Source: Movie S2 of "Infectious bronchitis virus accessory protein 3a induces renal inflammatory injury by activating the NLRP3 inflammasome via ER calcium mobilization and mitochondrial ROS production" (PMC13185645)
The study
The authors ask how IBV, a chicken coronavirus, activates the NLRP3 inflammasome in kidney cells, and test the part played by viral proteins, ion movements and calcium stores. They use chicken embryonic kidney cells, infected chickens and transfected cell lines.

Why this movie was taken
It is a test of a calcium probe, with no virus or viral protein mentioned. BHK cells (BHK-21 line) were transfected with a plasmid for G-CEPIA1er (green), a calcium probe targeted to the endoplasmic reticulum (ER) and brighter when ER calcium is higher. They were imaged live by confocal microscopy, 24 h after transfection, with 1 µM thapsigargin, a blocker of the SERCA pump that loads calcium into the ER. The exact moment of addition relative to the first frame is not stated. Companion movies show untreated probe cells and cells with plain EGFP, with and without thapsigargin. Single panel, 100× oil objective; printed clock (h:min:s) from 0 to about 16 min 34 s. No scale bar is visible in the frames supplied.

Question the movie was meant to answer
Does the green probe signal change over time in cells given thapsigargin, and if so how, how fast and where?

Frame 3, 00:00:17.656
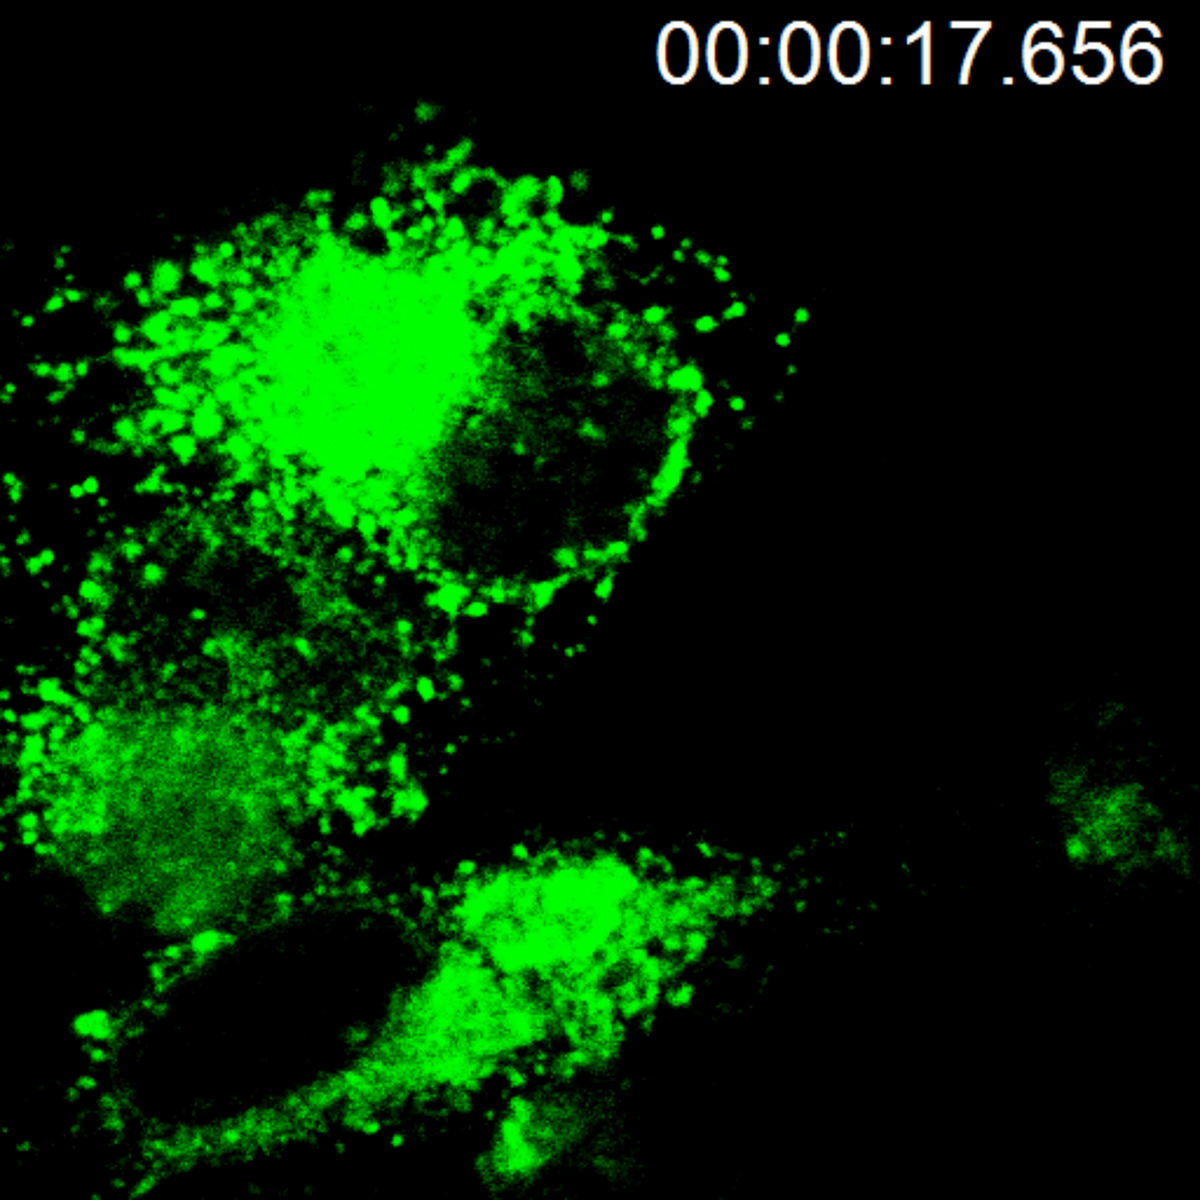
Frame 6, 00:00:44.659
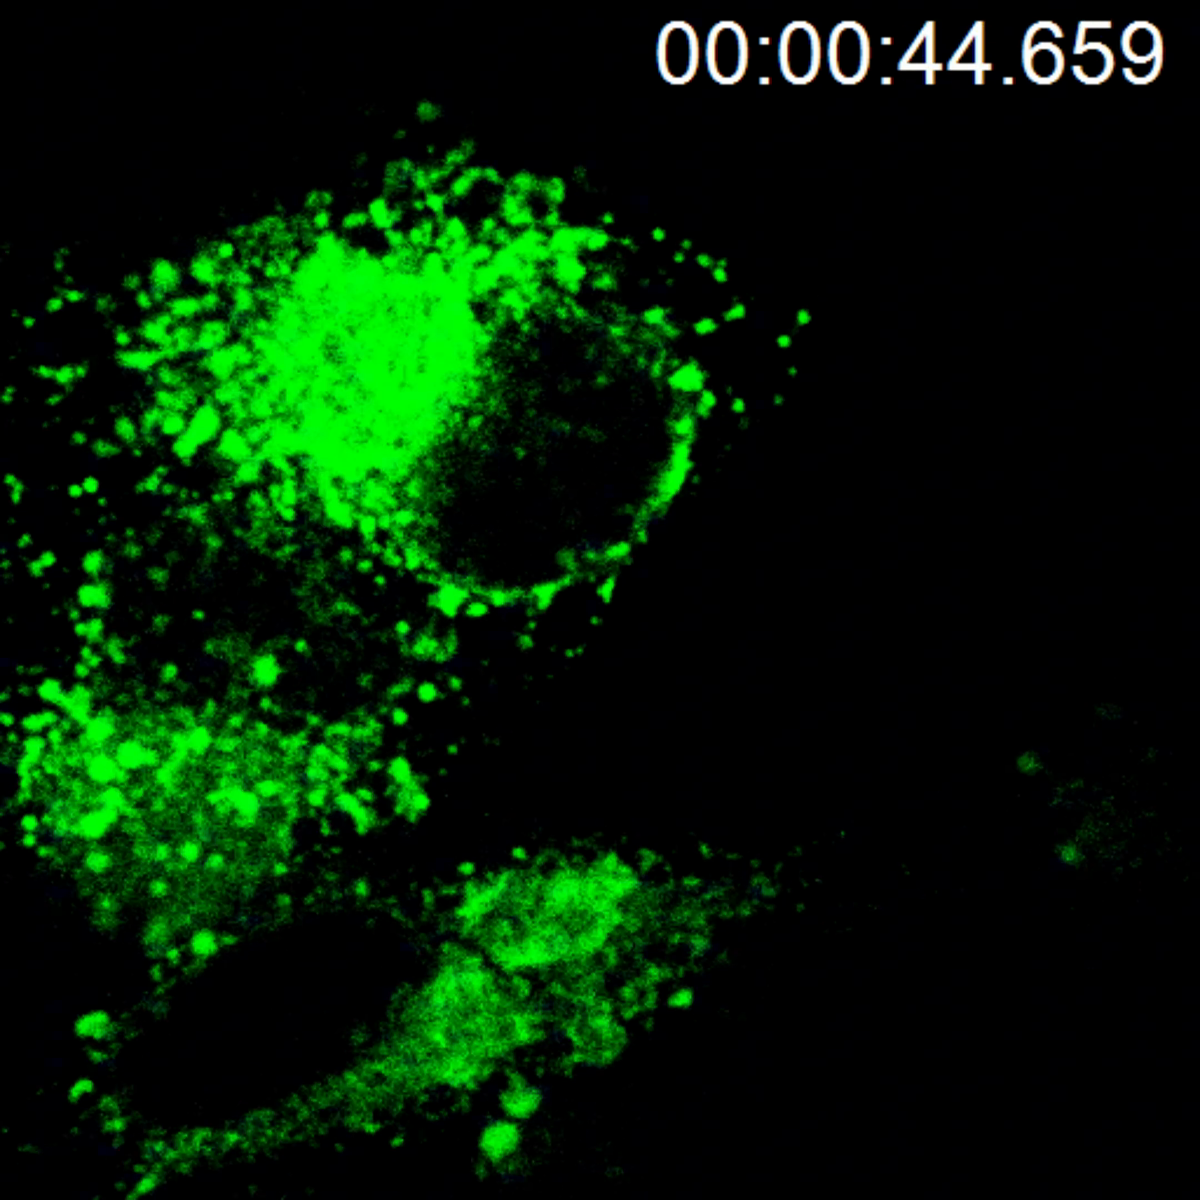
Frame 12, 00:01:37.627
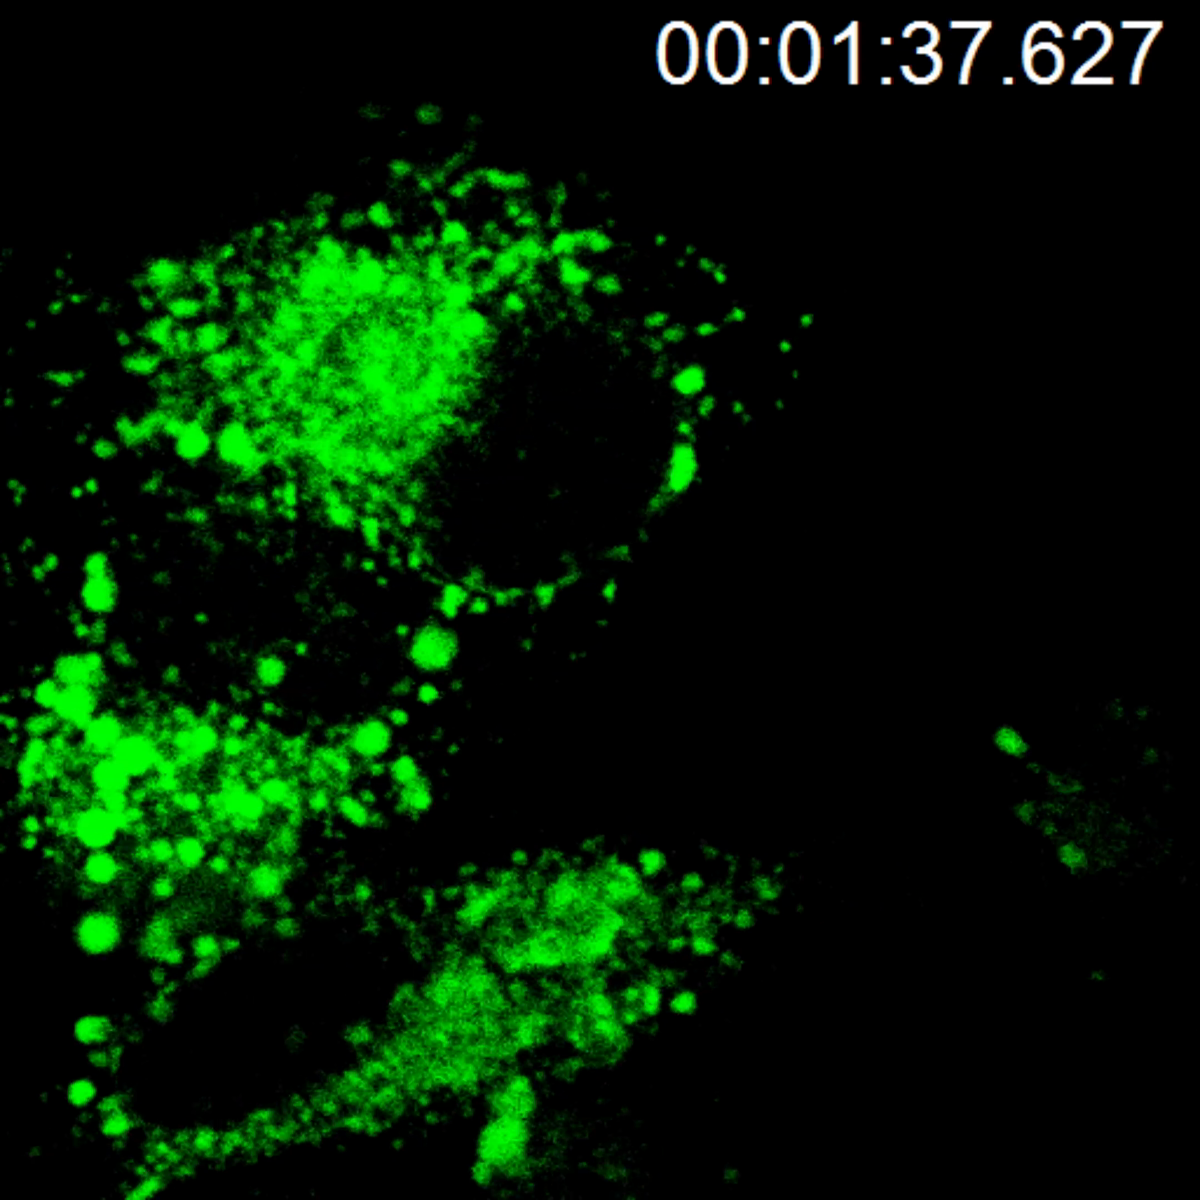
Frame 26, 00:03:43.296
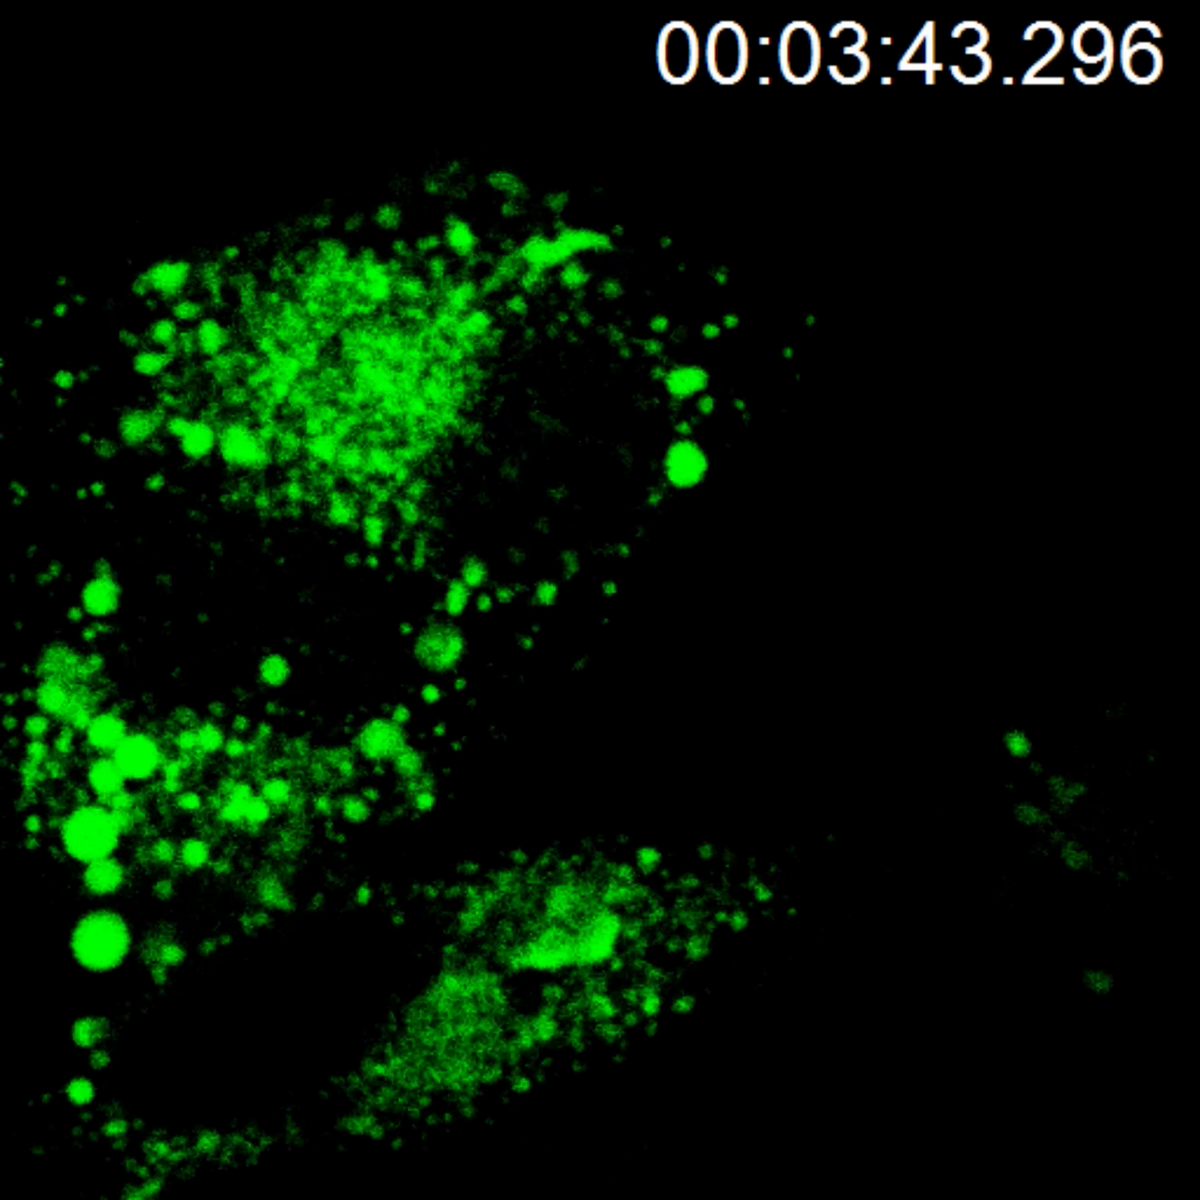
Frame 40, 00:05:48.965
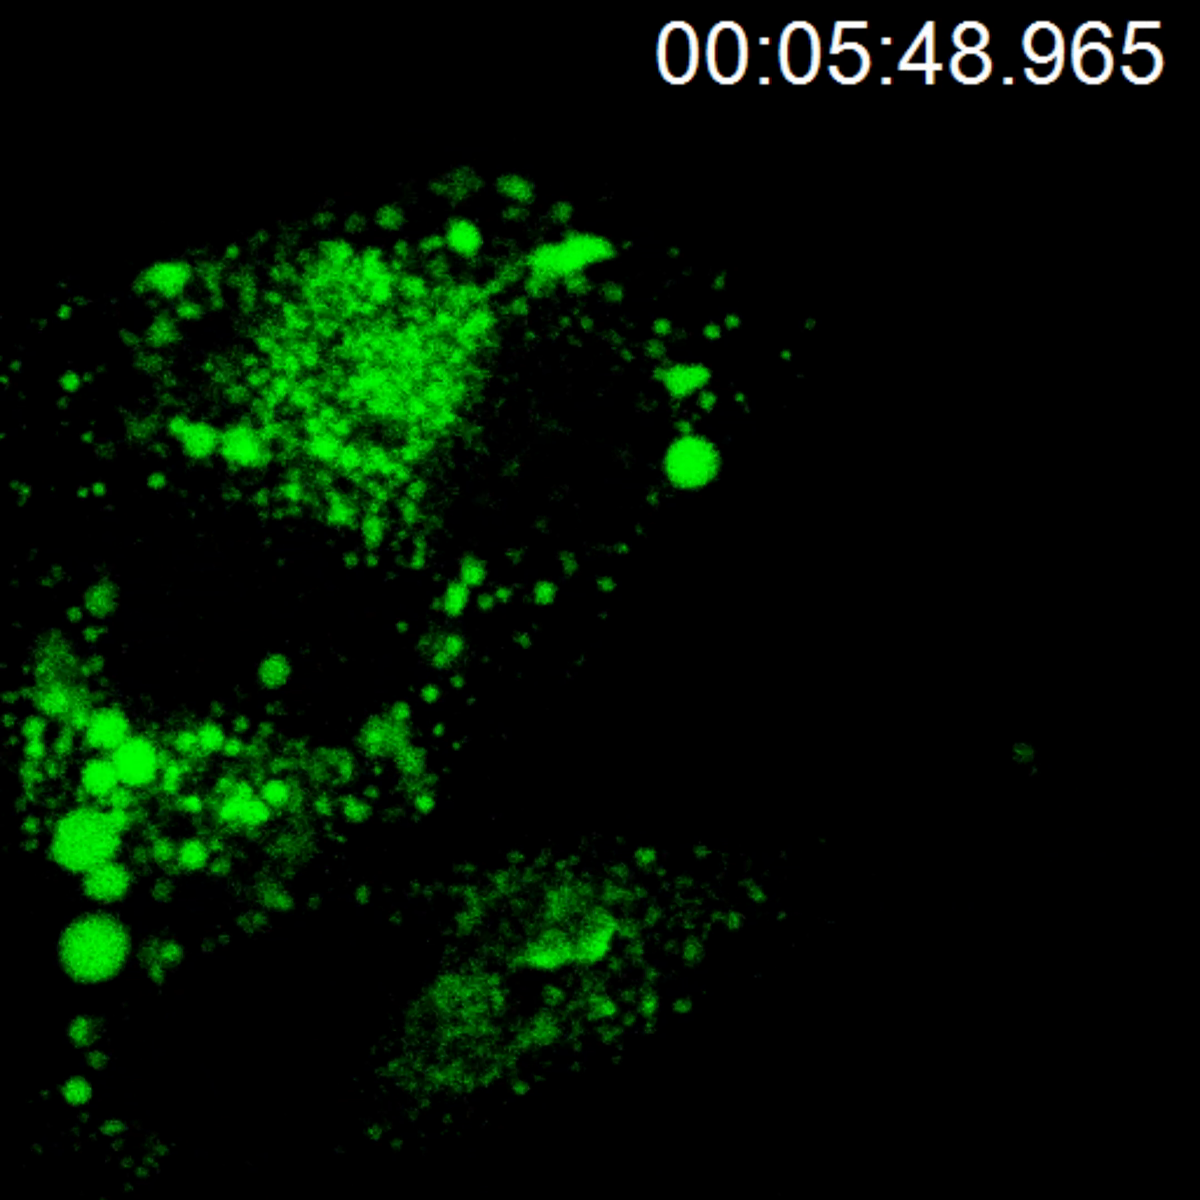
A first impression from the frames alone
ER turns into round vesicles within a minute, and several swell for minutes without visible mergers. Seen: round bodies emerge in dim ER from frame 4, are obvious by frame 10, and the isolated edge sphere and the rim sphere keep widening until about frame 42 while staying saturated. Known: SERCA block explains dimming but does not by itself predict spherical swelling this early. Inference: a rise in cytosolic calcium, osmotic entry of water, or cell injury may drive fission and swelling. A structural response would also confound an intensity-only calcium probe, since shape alters local brightness.

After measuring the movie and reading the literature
Calcium-store membrane rounds up; few balls swell
In one movie of cells given the calcium-pump blocker thapsigargin, many small round bodies of calcium-store membrane appeared within about a minute and about three of them kept swelling for four to five minutes, but what triggered this was not tested.

What cannot be tested comes first. There is one treated probe movie, no vehicle-only probe movie, no z-stack, no ER membrane marker and no cytosolic calcium dye. The trigger is therefore open.

The endoplasmic reticulum (ER) stores calcium and thapsigargin blocks its refilling. In this field the dimming ER also changes shape. Round bodies appear from frames 4-6 and are distinct by frames 8-10. The disc count rises from 4 to 27 by frame 30. Some of that is unmasking: planted discs inside saturated ER were never detected (0 of 13). Outside the initially saturated area the count still rises from 4 to 21, with at most one small disc in the untreated field.

Continued swelling is rare. Of 66 bodies followed from frame 10 to 32, 42 kept their width, 11 shrank, 11 faded or were lost, and 2 scored as swollen, one of these a tracking error. Adding two hand-tracked bodies leaves three large swelling ones in two cells: two edge spheres and one nuclear-rim body. The isolated edge sphere widens from 26 to about 60 px, roughly 2 um; the rim body rounds up from a crescent to 48 px. The edge sphere's growth survives near-unsaturated end-points and a second threshold, and its site was dark at frames 3-4.

Other corrections: the outer ER is already beaded at frame 1; spheres do touch and lose their border in one cluster, so 'no visible mergers' is not general; and fission is not shown.

The likeliest account is dilation of ER and nuclear-envelope lumen after drug addition. In one sphere, brightness barely falls while area grows 2.6-fold. That suggests supply or fusion rather than water entering a sealed bag, though section thickness and saturation weaken the inference. One of four followed spheres, on the nuclear rim, loses 98% of its signal in about 35 s: rupture, emptying or leaving focus. Addition stress remains a serious rival, because hypotonic medium swells ER in minutes.

The paper's text describes only declining fluorescence, though Fig. 4H shows the bodies without comment. Electron microscopy already reports perinuclear ballooning and vacuoles after 10 min of thapsigargin in RBL-1 cells, while neurons and most A549 cells gave no fission or vesicles. What is left is an earlier, live view of a few bodies in one BHK field: an ordinary case of a known kind, and a caution that this validation movie mixes calcium loss with shape change.

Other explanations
1. Addition stress (osmotic, solvent or mixing), about 0.25. For: hypotonic medium swells ER within minutes; imaging began right after addition. Against: treated EGFP cells contract rather than swell. Needs a vehicle-only probe movie, which does not exist.
2. Laser injury or unhealthy over-expressing cells, about 0.2. For: outer ER beaded at frame 1, very bright probe. Against: untreated probe cells imaged for 17 min show no spheres outside saturated ER; equal laser power is not known.
3. Unmasking or focus change. For the small discs: a real contributor, since the counter finds 0 of 13 planted discs in saturated ER and 6 of 27 discs at frame 30 lie where frame 1 was saturated. The second edge sphere's site was also 86% saturated at frame 1. For the edge sphere and rim body: about 0.1; the former's site was dark at frames 3-4, the latter visibly rounds up from a crescent, and 42 of 66 bodies keep their width. A single plane cannot fully exclude it.
4. Growth by fusion or overlap of neighbours rather than inflation: cannot be excluded for the second edge sphere; contact and border loss are seen elsewhere. Unlikely in plane for the isolated edge sphere.
5. Saturation or display artefact, about 0.03 for growth.
6. Endolysosomes or autophagic bodies, about 0.1; one body forms from the nuclear rim, no marker for the others.

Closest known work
Nearest: PMC12238333 (opened). 2 uM thapsigargin, RBL-1 cells; electron microscopy at 10 min shows enlarged perinuclear space and vacuoles; milder, with ER swelling, without extracellular calcium (60 min). Same: drug, minutes scale, nuclear-envelope swelling. Differs: fixed sections, other cells, ER-Tracker intensity unchanged live. Left as new: only the live earlier time course (first 1-5 min) of three single bodies in one BHK field.
PMC2668765 (opened): rapid ER fission in neurons by NMDA or ionomycin; 0.2 uM thapsigargin gave none (20 at 60 min, 6 at 10 min). Contrary.
PMC11938384 (opened): rapid ER vesicles with alpha1-oleate; 1 uM TG for 12 h gave none in most A549 cells, whorl-like deformations in 23%. Contrary.
PMC10264389 (opened): SERCA blocker CPA for 12 h widens the nuclear-envelope lumen to at most about 120 nm; smaller, slower.
PMC6733880 and PMC11069511 (opened): hypotonic medium makes swollen ER and giant ER vesicles; same look, other trigger.
PMC9030060 (opened): TRPV4-driven ER vesicle priming; ionomycin or store release alone excluded as cause.

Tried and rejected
Nuclear-rim continuity by ellipse sampling missed visibly intact control rim (0.38-0.47 coverage in one cell) and was dropped. Dark-hole counts in EGFP movies gave 4-13 in untreated and 0-2 in TG cells: against vacuoles from TG in those cells, if anything, though nucleoli contaminate the count. Automatic following failed to support widespread swelling (2 of 66, one a tracking error), so that claim was narrowed. Detector test with planted discs showed blindness in saturated ER, so the untreated zero covers only the rest of the field. The fall in field mean (51.5 to 0.31) was not read as calcium because of saturation and black clipping. Near-duplicate frames only at 117-118. Searches for laser-induced ER vesiculation and TG with G-CEPIA1er morphology gave no direct match.

